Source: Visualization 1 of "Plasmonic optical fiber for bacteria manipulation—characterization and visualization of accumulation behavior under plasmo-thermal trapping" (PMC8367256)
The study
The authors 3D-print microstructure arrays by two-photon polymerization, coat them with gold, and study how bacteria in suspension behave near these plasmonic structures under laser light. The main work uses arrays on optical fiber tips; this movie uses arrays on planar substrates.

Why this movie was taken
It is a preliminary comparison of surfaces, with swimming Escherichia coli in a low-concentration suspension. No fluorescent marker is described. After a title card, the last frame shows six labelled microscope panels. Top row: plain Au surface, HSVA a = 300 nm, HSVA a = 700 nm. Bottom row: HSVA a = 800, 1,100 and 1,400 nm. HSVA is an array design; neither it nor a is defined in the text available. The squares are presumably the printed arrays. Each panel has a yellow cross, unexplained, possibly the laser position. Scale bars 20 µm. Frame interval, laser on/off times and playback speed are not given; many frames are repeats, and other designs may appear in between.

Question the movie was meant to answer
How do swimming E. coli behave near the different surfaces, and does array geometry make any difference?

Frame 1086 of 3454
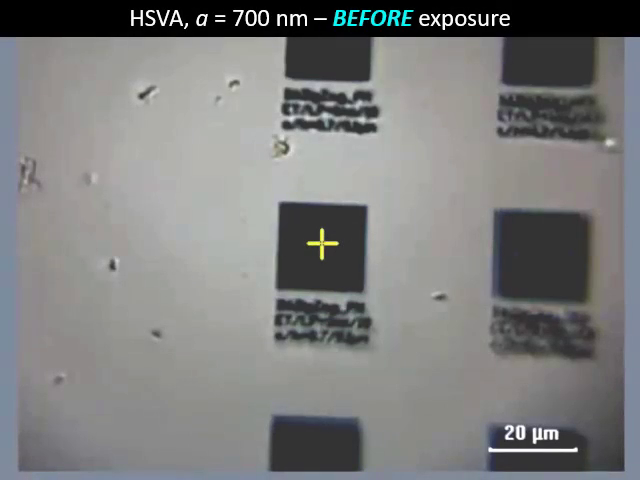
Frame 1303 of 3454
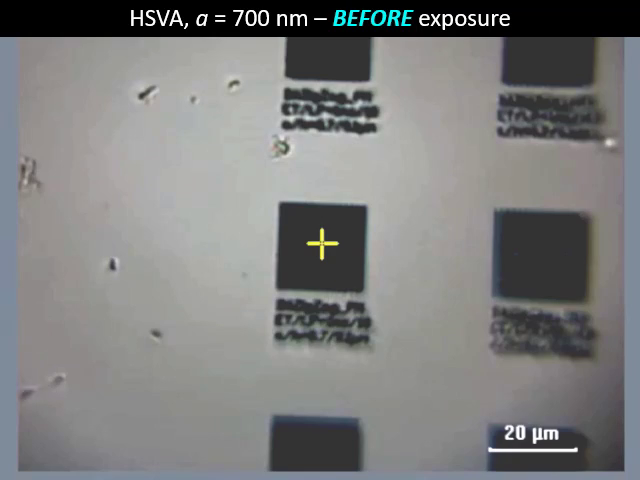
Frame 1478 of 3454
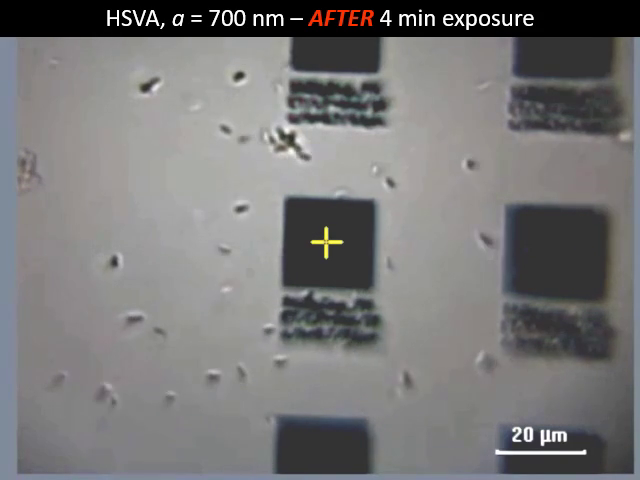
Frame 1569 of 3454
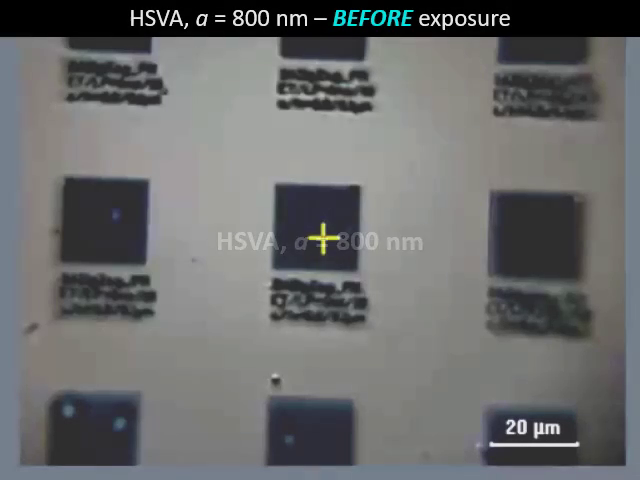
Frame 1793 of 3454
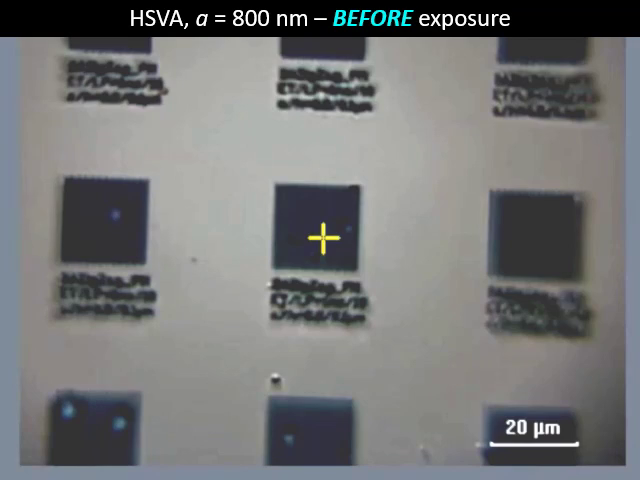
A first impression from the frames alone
A pre-existing attached clump becomes a larger rosette of E. coli-sized rods across the exposure. Seen: before exposure the body is a compact ring with short projections (1085-1303). When the post-exposure clip is shown it is an X-shaped cluster of rod-like lobes with more rods beside it (1381). It is still a multi-rod cluster at 1478, when contrast is reversed. The notes record about 5.5 µm growing to about 8 µm, plus one lasting new lobe. Inference: the only clear lasting gain of cells is at a biological or debris seed off the heated array. Heating may raise the local encounter rate, while cell-cell or cell-debris adhesion does the retaining. A transient thermal crowd would then become a first step toward a microcolony. The growth during exposure was not filmed, and focus differs.

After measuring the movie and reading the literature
A stuck clump gained at least one bacterium
One small clump already stuck to the surface takes on one more rod on camera after the laser is off and perhaps one more during the unfilmed exposure, but most of its apparent growth is a change of focus.

What could not be tested comes first: there is no film during exposure, no unexposed clump followed for four minutes and no focus series, so whether the laser caused any gain is unknown.

A small body stuck to the gold below the upper label in the 700 nm field looks like a ring before exposure and an X of rods after. Most of that is focus. Two attached neighbours swell by roughly 40-70% in defocused frames though nothing has joined them; where they match the before clip best, the clump is only 20% larger in area and 12% longer.

Did it gain a rod while nobody was filming? Perhaps. My first focus fit made the case look strong, 41-50% for the clump against 94-97% for neighbours, but it aligned the clump with a neighbour's shift. With each body aligned on its own, the clump reaches 77-78% and the seven other bodies 88-97%. It is still the worst of eight, and the lower-right arm is still missing before, yet the misfit is spread out and tilting of rods already present would also fit.

The better event is on camera. The clump has no left lobe at 1315-1381; a free rod lies alongside at 1387; a separate left lobe is there at 1405 and at the end of the clip, 1537. It is out of place in three samples, so it swings or may be exchanged. Imaging was impossible during exposure, so this rod joined with the laser off. Five other contact episodes were not retained, making one of six by eye.

This fits ordinary adhesion to an existing clump in a crowded field. That crowding raised the contacts is inference. One of eight attached bodies gained; seven did not. Nothing shows a microcolony, and cells on the black array cannot be seen.

The paper counts attracted cells; Fig. S1 marks this clump grey, present since before, beside a defocused after frame. Passages searched do not discuss seeds, and the other three movies cannot resolve attached cells.

The nearest known work shows E. coli seed aggregates recruiting swimmers through adhesins, with weak bonds letting some go; preferential attachment to aggregates is a named idea; laser clustering of E. coli on gold is known. What is left is the setting: one rod, one clump, off the hot spot. Filming seeded and bare sites through focus, with and without laser at equal swimmer density, would decide it.

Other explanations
(a) Focus alone, no gain at all: about 5%; for the lower-right arm only, about 15%. For: defocus explains most of the area change. Against: the clump is worst of 8 in the focus fit; the left lobe is absent and then present at similar focus.
(b) Rods already in a three-dimensional clump tilted or moved, no gain during exposure: about 30% for the lower-right arm, about 5% for the left lobe. For: the before image is a dark ring that could hide steep cells, and the misfit is spread over the clump. Against: a free rod lies alongside just before the left lobe appears.
(c) The left lobe is a swinging or exchanging visitor, not a lasting join: about 15%. For: out of place at 1411, 1471, 1507. Against: present in most samples 1405-1537.
(d) Direct laser effect (deposition or heat-altered stickiness): about 5%. Against: about 24 µm from the cross, 7 other bodies unchanged, and the filmed rod joined with the laser off.
(e) Chemotaxis to the clump: below 3%; no tracks measured.
These overlap and are not a sum to one.

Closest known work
Nearest, PMC5056481 (opened, passages): in E. coli K-12 W3110 motile cells collide into seeding aggregates that recruit more swimmers through Ag43 or curli, with weak bonds leaving some cells in exchange. Same: swimmers join a clump and some do not stay. Differs: dense suspension, minutes to hours, mutants, no laser or gold.
PMC6420035 (opened, passages): simulations of preferential attachment of planktonic cells to surface aggregates. Same idea; a model, not this experiment.
PMC5386207 (opened, passages): laser clustering of E. coli on gold nano-islands within 28 s. Same: photothermal crowding on gold. Differs: cluster at the laser spot, no pre-existing clump in those passages.
PMC11636517 (opened, passages): review including bubble-driven fixing of cyanobacteria on a gold array; on the hot spot.
PMC7275075 (abstract only): flow directs attachment on curved surfaces.
Left as new: only the setting, one rod joining an off-spot clump after photothermal crowding.

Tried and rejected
Whole-clump area over all frames: neighbours also change with focus. Fixed-point lobe intensities: offsets shift between focus states. Polar kymograph: shows the left lobe but mixes polarity with focus. First focus-blend fit: clump registered with the neighbour's shift, which deflated its fit to 41-50%; replaced by own-shift fits on 8 bodies, where the clump rises to 77-78% and the case for an unfilmed arm weakens. Same-clip noise check: before-early against before-late R2 0.97-0.99 for all 8 bodies. Contact rate per time not computed: playback rate unknown, every sixth frame decoded. The end montage from 3004 collates the same after clips and is no replicate.

